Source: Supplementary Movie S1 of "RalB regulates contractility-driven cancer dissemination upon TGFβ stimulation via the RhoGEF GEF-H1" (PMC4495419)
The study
The authors use human lung adenocarcinoma A549 cells, with or without TGFβ treatment (used to induce epithelial-mesenchymal transition, EMT), to study how cells invade a surrounding matrix and what Ral and Rho signalling do in it.

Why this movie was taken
It compares untreated cells (left panel) with TGFβ1-treated cells (right panel; 2 ng/ml, 7 days according to the matching figure) in the Circular Invasion Assay. Cells are plated on glass around a stopper; the stopper is removed and Matrigel is laid over the cells, filling the empty space. Cells therefore adhere to glass below and face matrix above and in front. At the start the cell layer is on the left of each panel and the matrix-filled, cell-free area on the right. Greyscale transmitted-light images; no fluorescent marker is mentioned. Images were acquired every 15 min for 46 h; the file has 46 frames, so probably about 1 h per frame (not stated). No clock is printed. Scale bar 100 µm.

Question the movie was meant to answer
How do untreated and TGFβ1-treated cells behave within the layer and at its border with the matrix over time, and do they differ?

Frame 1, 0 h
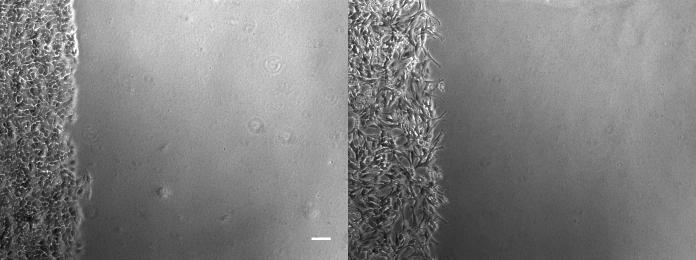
A549 cells are lung adenocarcinoma cells that keep a partly epithelial character, holding neighbours through cadherin junctions and moving, when they move, largely as a sheet. TGFβ1 acts through its receptors and Smad signalling to push them into EMT: in other work on these cells, E-cadherin falls, N-cadherin and vimentin rise, and actin and adhesions are reorganised for single-cell migration. Here both populations sit on glass with Matrigel above and ahead, so a border cell must either crawl between glass and gel or make a path through the gel by pulling, squeezing or proteolysis. Ral and Rho GTPases are candidates for controlling this, through protrusion and membrane delivery (Ral) and actomyosin contractility (Rho).

At the start the two states already differ. Untreated cells are small, compact and tightly packed, and they end in a fairly smooth front shaped by the removed stopper. TGFβ1-treated cells are spindle-shaped and lie in many directions, with larger flat cells among them, and their border is ragged because thin processes already point into the matrix. Contacts look looser, though transmitted light cannot show junction proteins. No cell has clearly left either layer, so the shape difference reflects the pretreatment; whether it translates into invasion is still open.

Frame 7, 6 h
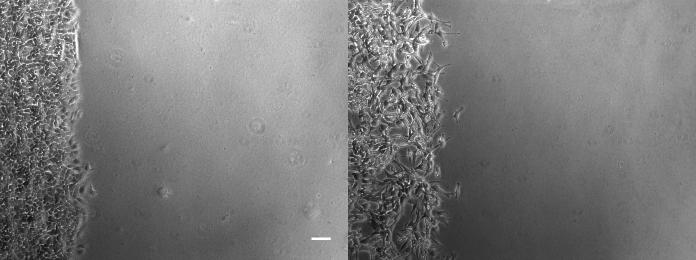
The TGFβ1-treated layer has begun to release single cells into the matrix. One leaves the lower border by 3 h, then slips back slightly, and at 6 h a spindle from the border reaches out and touches it. A second stretches a thin process outward at 4 h, is free at 5 h and lies a little farther out at 6 h. That order fits mesenchymal migration: protrude, grip the gel or glass, then contract and release the rear. Both cells remain within roughly 100 µm of the layer, so early movement is halting, perhaps because they are still testing or opening a path. Near the top, other border cells extend long processes but have not clearly detached.

Behind them, treated cells rearrange and gaps widen, consistent with weak cohesion plus contractility, although transmitted light cannot separate the two.

The untreated layer stays compact and its front creeps only some 10–15 µm, as one intact edge; the few cells projecting at its lower border were already there and remain attached. Free space alone is therefore not enough to draw single cells out over 6 h.

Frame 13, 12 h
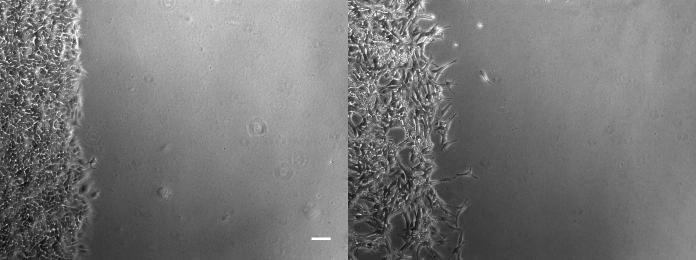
The TGFβ1-treated cells are now moving out as individuals and loose strands. The free cell beside the middle border covers about 200 µm in 6 h, travelling along the border as much as away from it. It alternates between compact and spindle shapes, compact at 7 and 11 h and long at 9–10 h, and goes faster after 10 h. That suggests repeated cycles of protrusion, adhesion and actomyosin contraction, with no strong outward guidance.

The spindle that touched the first escaper near the lower border also comes free. At 8 h the two are compact and well apart, and the second soon lies against the border spindles again, so contact was followed by separation. The first stays out, and a process growing from the layer since about 10 h nearly meets its inward-pointing process by 12 h. The outgrowth from the layer therefore looks like a follower's protrusion. Near the top, two border cells detach by 7–8 h and lose their processes. One rounded body stays put while the other drifts outward until about 11 h; stalled invaders or dying cells are both possible. Gaps in the layer persist.

The untreated front moves forward some 15–20 µm without shedding a cell. Its cohesion still holds, and the sheet itself is slowly motile or expanding.

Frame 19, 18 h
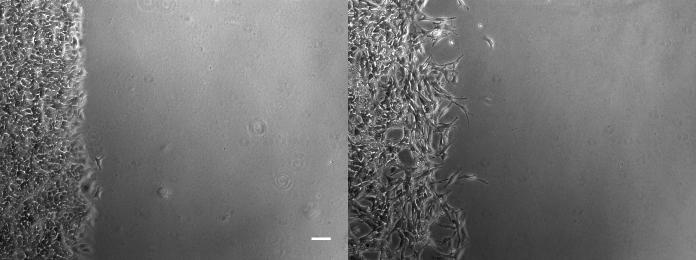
The TGFβ1-treated cells now push out mainly as linked spindles, and individual escape is only intermittent. In the lower strand, the link between leader and layer is lost at 15 h, when the leader lies compact and apparently alone. From 16 h a spindle behind bridges the gap again and the leader extends outward. This favours a follower joining it, perhaps along a track already opened in the matrix. Along the middle border, spindles lengthen outward from 15 h and curve by 18 h, while smooth concave edges between anchored border cells suggest contractile tension. The free cell covers about 180 µm, mostly along the border, again alternating long (15 h) and compact (17 h), so its guidance outward remains weak.

The two small round bodies hardly move for 6 h and put out no new processes, so they are likelier dying or stalled cells than active invaders.

The untreated front keeps creeping as an intact sheet, about 45 µm in total since the start, so these cells do move, but together. One projecting cell runs slightly ahead of it and looks nearly detached, so cohesion there is strong but perhaps not absolute.

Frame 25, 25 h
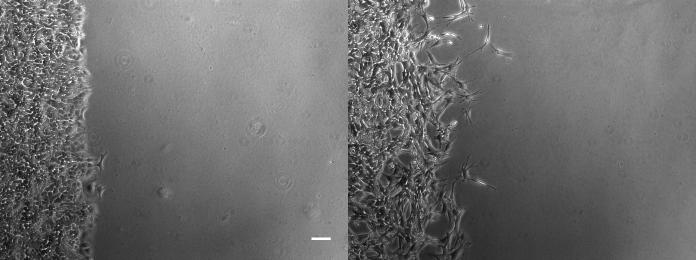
The TGFβ1-treated cells now leave mainly by following one another. Near the top, the free cell stalls and stretches along the border until about 21 h, while a border spindle extends toward it and reaches it by 22 h. By 24 h only a thin strand spans back to the layer, and at 25 h two elongated cells lie outside, one farther out. A follower probably pulled its body outward and left a thinning tail, though division of the free cell could also give two. In the lower strand, a second body likewise moves up behind the leader, whose tip gains only about 40 µm. Followers may use adhesive contact or a track the leader opened.

At the middle border, a curved spindle appears free by 20 h but then stays put, so detachment alone does not ensure invasion. One gap inside the layer nearly closes while another persists, showing continued rearrangement.

The untreated front creeps only slightly. Its projecting cell still appears tethered, so it has not escaped.

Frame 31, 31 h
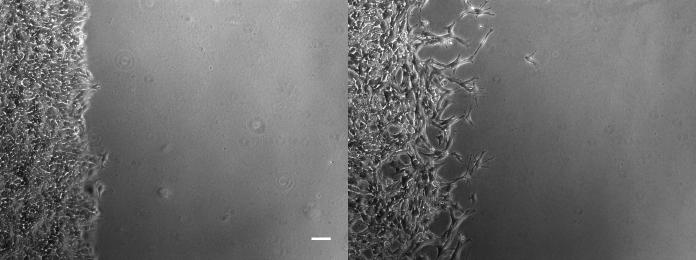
The TGFβ1-treated cells now show both modes of invasion at once: one cell migrates singly, while others are joined by strands from the layer. Near the top, the outer cell separates from its partner and moves about 150 µm farther out in 6 h at a fairly even pace, alternating between compact and short-branched shapes. This is the most persistent outward run so far, so it can advance without a visible link to the layer. At the upper edge of the field, a border spindle extends outward, loses the rear strand to its neighbour by about 28 h and shifts its body roughly 80 µm outward by 31 h, as expected if contraction frees the rear.

The partner stays nearly in place, stretching along the border, until a border spindle reaches it at about 30 h. The stationary curved cell at the middle border is similarly contacted from about 29 h. The followers may be gripping these cells or using matrix they have already remodelled. The lower leader pulls its extended tip back at 27–28 h and then lies bundled with neighbouring spindles, probably through contraction after losing front adhesion, so invasion is partly reversible.

The untreated front adds small projections and moves forward another 10–15 µm as a sheet, releasing no cells.

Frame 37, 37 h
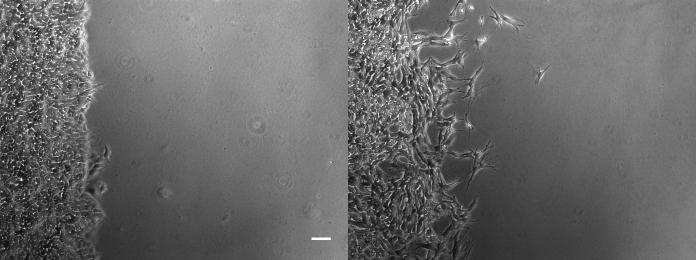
The TGFβ1-treated cells now detach through loss of their rear links, and escaped cells meet as well as part. Near the top, the partner cell and the spindle that had reached it draw together into a compact form by 34 h, trailing a thin thread that is gone by 36 h, as expected when contraction outpulls rear adhesion. Separate bodies lie there at 35 h. The outermost, most simply the former stationary partner, moves on outward, although division after rounding is also possible. By 36 h it touches the cell that freed itself at the upper edge of the field, which has travelled about 160 µm outward in 6 h with a branched front. At 37 h the two lie rear to front. The farthest cell covers roughly 90 µm by 34 h, mostly along the border, rounds, then stretches and stalls, so its earlier persistence was not fixed.

Along the middle border, the small star-shaped cell loses its link to the layer by 34 h but gains a fine strand to a neighbour. Lower down, a spindle bridges again to the leader bundle by 35–36 h. Contacts are thus exchanged as well as lost.

The untreated front extends fine processes and creeps on as a sheet, still releasing no cells.

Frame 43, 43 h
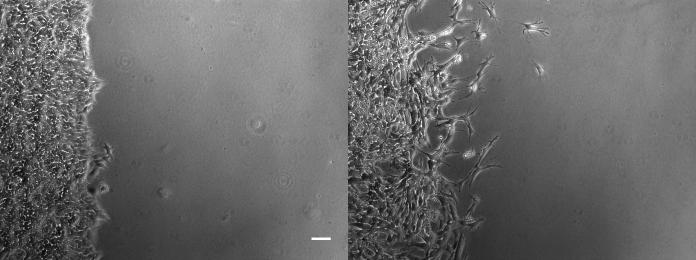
The TGFβ1-treated cells keep invading in bursts, and one cell's stall does not stop its neighbour. The farthest cell goes nowhere in 6 h and only changes shape. The branched cell from the upper edge moves some 130–150 µm outward, spread over the whole interval, and ends with a fan of processes at its front, as expected for mesenchymal protrusion and matrix gripping. The cell that had touched its rear parts from it by 38 h, turns along the border and stays behind. Contact between escaped cells therefore need not become following; repulsion on contact would explain it, though one encounter cannot show this.

Links to the layer still break and reform. The strand to the lower leader bundle is lost by about 39 h, touches the bundle again at 41–42 h, and its cell is a compact, almost separate body by 43 h, probably after its rear released. Meanwhile the bundle opens into diverging spindles that gain roughly 50 µm. The small star-shaped cell rounds up and is hard to follow after 41 h, so this detached cell may not be an active invader.

The untreated sheet advances another 15 µm or so and remains cohesive, releasing no cells.

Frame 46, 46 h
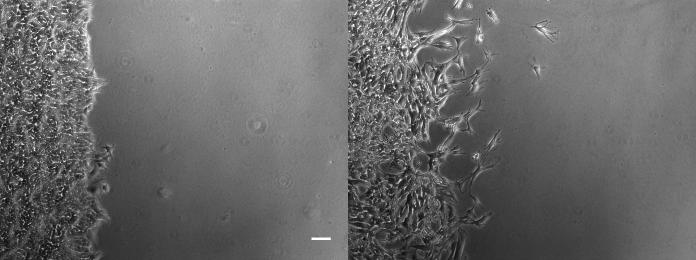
The TGFβ1-treated cells keep advancing singly while border cells rebuild contacts, and the contrast with untreated cells holds to the end. The fan-fronted cell moves another 50 µm or so outward and becomes the farthest, its branched front still leading, while the former leader stalls and only changes shape. Persistence therefore seems to be a changing state of each cell, perhaps set by local adhesion or matrix.

In the lower leader bundle, the diverging spindles part by about 45 h, leaving one free outside. The compact body nearby drifts slightly outward without respreading, so its rounding may not mark ordinary migration. Higher up, a rounded border cell respreads by 44 h and joins the cell above, enclosing a cell-free gap, and a layer process reaches a detached spindle by 46 h. Treated cells thus stay capable of contact, although it is labile.

The untreated front releases no cells, yet it has moved forward about 100–110 µm since the start, at some 2 µm per hour. Both populations therefore enter the free area, the untreated as a sheet and the treated as scattered cells and strands. TGFβ1 pretreatment accompanies this change of mode; Ral and Rho roles are not tested here.

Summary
Untreated A549 cells behave as a cohesive sheet between glass and Matrigel. From 0 to 46 h they stay compact, their front advances steadily by about 100–110 µm in all (some 2 µm per hour), and the few cells projecting from its lower part stay next to it. Outward drift is strongest near the front and fades deeper in the sheet, which fits edge-led spreading, with growth also possible. TGFβ1-treated cells start as spindles with loose contacts and a ragged border. Single cells leave from about 3–6 h, and by 12 h gaps have opened inside the layer. From 15 to 25 h, linked spindles and followers carry much of the outward movement. After 25 h some cells move persistently alone, and by 46 h the farthest lie roughly 500–600 µm beyond the starting border, while linked strands bridge cell-free gaps nearer the layer. The cells elongate, become compact, lose their rear links and stall in turn. This fits mesenchymal cycles of protrusion, adhesion and contraction, although the movie shows neither the forces nor the molecules. Detachment is often reversible, because strands to neighbours break and reform.

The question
The two populations differ clearly, mainly in how they move. Untreated cells keep a dense layer and move forward slowly behind an intact front with short projections (0, 25 and 46 h). TGFβ1-treated cells rearrange, open gaps and enter the matrix area both singly and as loose strands (12, 25, 37 and 46 h). The movie therefore answers the question clearly for these two fields. It answers only partly how general the difference is, since it shows one field per condition and few escaping cells. It cannot tell crawling on glass beneath the gel from penetration of the gel, or loss of cohesion from increased motility. It does not test Ral or Rho.

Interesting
First, escaped cells switch between outward runs, travel along the border and stalling, and by 46 h the lead passes to a cell that left the upper border around 28–32 h. Persistence may be a changing cell state or reflect local matrix. I am fairly sure of the switching but not of its cause. Tracking many cells with labelled actin and imaged collagen-free or fibre-containing gels could separate these.

Second, followers reach earlier escapers and strands reform (16–31 h, 46 h), yet two escaped cells that touched at 36–37 h then parted. Leaders may leave usable tracks, or residual cadherin contacts may guide followers. In the same study's matrix-deformation movie, an escaped treated cell leaves a line in the matrix that lasts for hours after it has gone, which makes tracks plausible but does not show that followers use them. Confidence is moderate. N-cadherin blocking, protease inhibition and labelled matrix would test this.

Third, gaps opened inside the treated layer by 12 h and had largely filled by 31–37 h, while larger gaps with concave edges lay near the border. Contractility may open them, and division or spreading may refill them. In the same study's companion movie, cells given the ROCK inhibitor Y27632 still spread outward, joined by long thin processes around rounded cell-free windows, so ROCK-driven contraction is probably not needed for either. In other cancer cells, ROCK-dependent contractility is likewise largely dispensable in stiff, confining microtracks (PMC9110550). Confidence in the cause is low. Nuclear labels to count divisions, plus myosin inhibition and laser cutting of strands, would help.

